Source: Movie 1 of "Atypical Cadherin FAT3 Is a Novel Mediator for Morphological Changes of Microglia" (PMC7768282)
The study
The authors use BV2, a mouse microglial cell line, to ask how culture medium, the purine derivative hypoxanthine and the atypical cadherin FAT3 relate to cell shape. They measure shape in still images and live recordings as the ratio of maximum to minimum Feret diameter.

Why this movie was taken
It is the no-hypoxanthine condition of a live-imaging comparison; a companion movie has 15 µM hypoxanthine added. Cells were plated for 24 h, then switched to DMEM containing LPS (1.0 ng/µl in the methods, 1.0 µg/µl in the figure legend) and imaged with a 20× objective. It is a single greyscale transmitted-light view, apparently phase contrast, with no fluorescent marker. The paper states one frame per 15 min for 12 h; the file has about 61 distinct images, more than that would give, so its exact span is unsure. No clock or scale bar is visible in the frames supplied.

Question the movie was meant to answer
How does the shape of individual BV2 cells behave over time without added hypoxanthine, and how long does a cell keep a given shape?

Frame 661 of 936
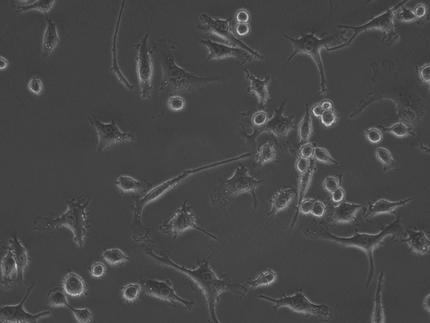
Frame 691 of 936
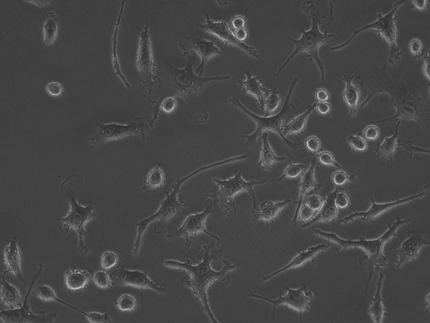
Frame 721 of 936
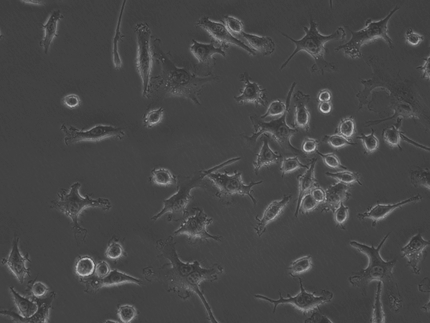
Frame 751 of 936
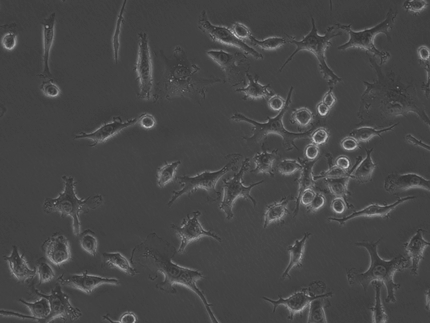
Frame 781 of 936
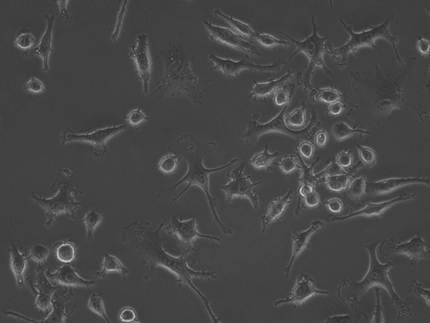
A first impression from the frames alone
A large cell appears to round, respread and round again several times before dividing. Seen: a large compact cell at roughly one site is a smooth bright sphere near frame 721, a wider granular cell at 751, a sphere at 781, a spread oval at 811 and a sphere at 841-901. A touching pair of smaller spheres replaces it at 931. The notes treated each swing as evidence for or against mitosis. Read as one sequence, it suggests repeated false starts before a successful division. Established: in other cells, stress in late G2 or early prophase can reverse mitotic entry (antephase response, partly p38-dependent), and TLR4 signalling activates p38. Inference: LPS-treated BV2 cells may hesitate at mitotic entry, adding round-flat-round switches to Feret ratios that look like interphase plasticity. Weak point: one image per nominal 15 min in a busy group, so two cells could have been swapped.

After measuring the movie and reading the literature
One cell rounds up repeatedly before dividing
In one movie of mouse microglia-like cells given LPS, a single large cell appears to become a bright ball twice and loosen each time before rounding again and being replaced by a touching pair, but nothing in the images shows whether the early balls were failed attempts at division or ordinary rounding.

The decisive test, chromatin or cyclin state in the early spheres, cannot be run on an unlabelled movie, and automatic segmentation failed to prove identity. What follows concerns one cell.

Movie 1 contains 32 distinct images, each held for 30 file frames, and matching to Fig. 4A fixes the interval at 15 min. Drift is about a pixel and focus is steady. In the lower-left group one large cell goes from ruffled round to a bright sphere at frame 721, a broad granular cell at 751, a sphere at 781, an elongated ruffled oval at 811, a looser oval at 841, spheres at 871 and 901, and a touching pair at 931. That is two reversed roundings and a final one, with the pair 105 min after the first sphere.

The cell moves about 30 px twice, more than its diameter, so continuity is inferred. Its sphere radius returns to 8.0-8.5 px each time, neighbours pair off by eye, and no other cell of that size is near. I put a swap at about 12%.

Were the early spheres mitotic? Their ring contrast (2.41, 2.44) matches that of the same cell just before division (2.51, 2.45) and is above the 2.03-2.39 of reference spheres. In Movie 2, 12 of 12 cells with comparable large spheres divided, by eye. This counts against my preferred reading. For it: a nucleus-like ring is visible between the two spheres, at least two smaller cells in Movie 1 become crisp spheres and loosen without dividing, BV2 cells are reported to shuttle between shapes, and interphase rounding can look mitotic. Edge roughness and interior texture did not discriminate. The simplest account is ordinary rounding in a large pre-division cell and then one division, about 63%. Reversed mitotic entry remains possible at about 18%. The LPS/p38 cause is untested, since both movies contain LPS.

The paper does not illustrate this cell and, in the passages read, does not discuss mitosis. A firmer side result is that its one illustrated no-hypoxanthine cell in Fig. 4A is a pre-division sphere at 30 min and divided by 45 min, so at least that Feret trace includes mitotic rounding. Reversal of early prophase under stress is known (summarised; originals inaccessible). Nine searches found no report of repeated full rounding before one division. This is a curiosity for a reporter experiment, not an established finding.

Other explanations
1. Reversed mitotic entry (antephase-like), about 18%. FOR: ring and radius of images 25 and 27 (2.41, 2.44; 8.0, 8.2) match the same cell just before division (2.51, 2.45; 8.5, 8.5); 12 of 12 comparable Movie 2 spheres divided; three roundings in 105 min. A nucleus in image 26 is compatible with reversal before nuclear envelope breakdown. AGAINST: 1 cell; no marker; antephase is defined before visible chromosome condensation and nothing I read describes full rounding in it; small spheres that loosen show that a bright sphere alone is not proof of mitosis. The p38/TLR4 link is wholly untested.
2. Identity swap between two cells, about 12%. FOR: 15 min sampling, jumps longer than a cell diameter, crowded group, segmentation could not separate the cells. AGAINST: recurring size, neighbours paired off by eye, no second large cell near.
3. Focus, drift or splice artefact, under 2%: focus, registration and holds are steady.
4. Exit from mitosis after nuclear envelope breakdown, then re-entry, about 2%: a nucleus-like structure is back 15 min later and the cell re-rounds in 30 min, which is too fast.
5. The final pair is not its daughters, about 5%: it replaces the sphere on site with plausible sizes, but the movie ends there, so daughter spreading is unseen.

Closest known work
Nearest opened: PMC7768282 (source): BV2 cells shuttle between round and elongated; same movie. Left as new: only that 1 cell did so twice, with full spheres, shortly before an apparent division.
PMC10165398 (opened): interphase cells that partly lose adhesion round up through ROCK and ERM changes resembling mitotic rounding; same appearance, but induced by Accutase in HeLa.
PMC5007458 (opened): late-G2 antephase cells; summarises earlier work in which early-prophase or antephase cells reverted under stress via CHFR and p38; a possible mechanism, defined by chromatin and cyclin B1 rather than whole-cell rounding.
PMC5145874 (opened): LPS-treated BV2 imaged every 10 min for 24 h for area, circularity and motility; same system; nothing on rounding before division in the passages read.
PMC3763371, PMC9106588, PMC6122981, PMC7614879 (abstract openings only): control of mitotic rounding and respreading; none mentions repeated rounding before one division.
PMC2132863 and PMC2172205 (prophase reversal; CHFR and p38): not in the open collection, not read.

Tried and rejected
Automatic segmentation to prove identity by area: failed, the cell merged with neighbours in all ten images. Fringe roughness as a test for a non-mitotic edge: this cell is rough throughout (0.051-0.068), including just before division (0.063, 0.058), so it does not discriminate. Interior texture: no chromosome plate or nucleus could be called in images 25, 27, 30 or 31. First ring detector returned nothing, rewritten. Ring brightness as a mitosis marker in small cells: rejected, some loosen without dividing. Fixed-window history strips lost moving cells, so I give no rate of repeated rounding.

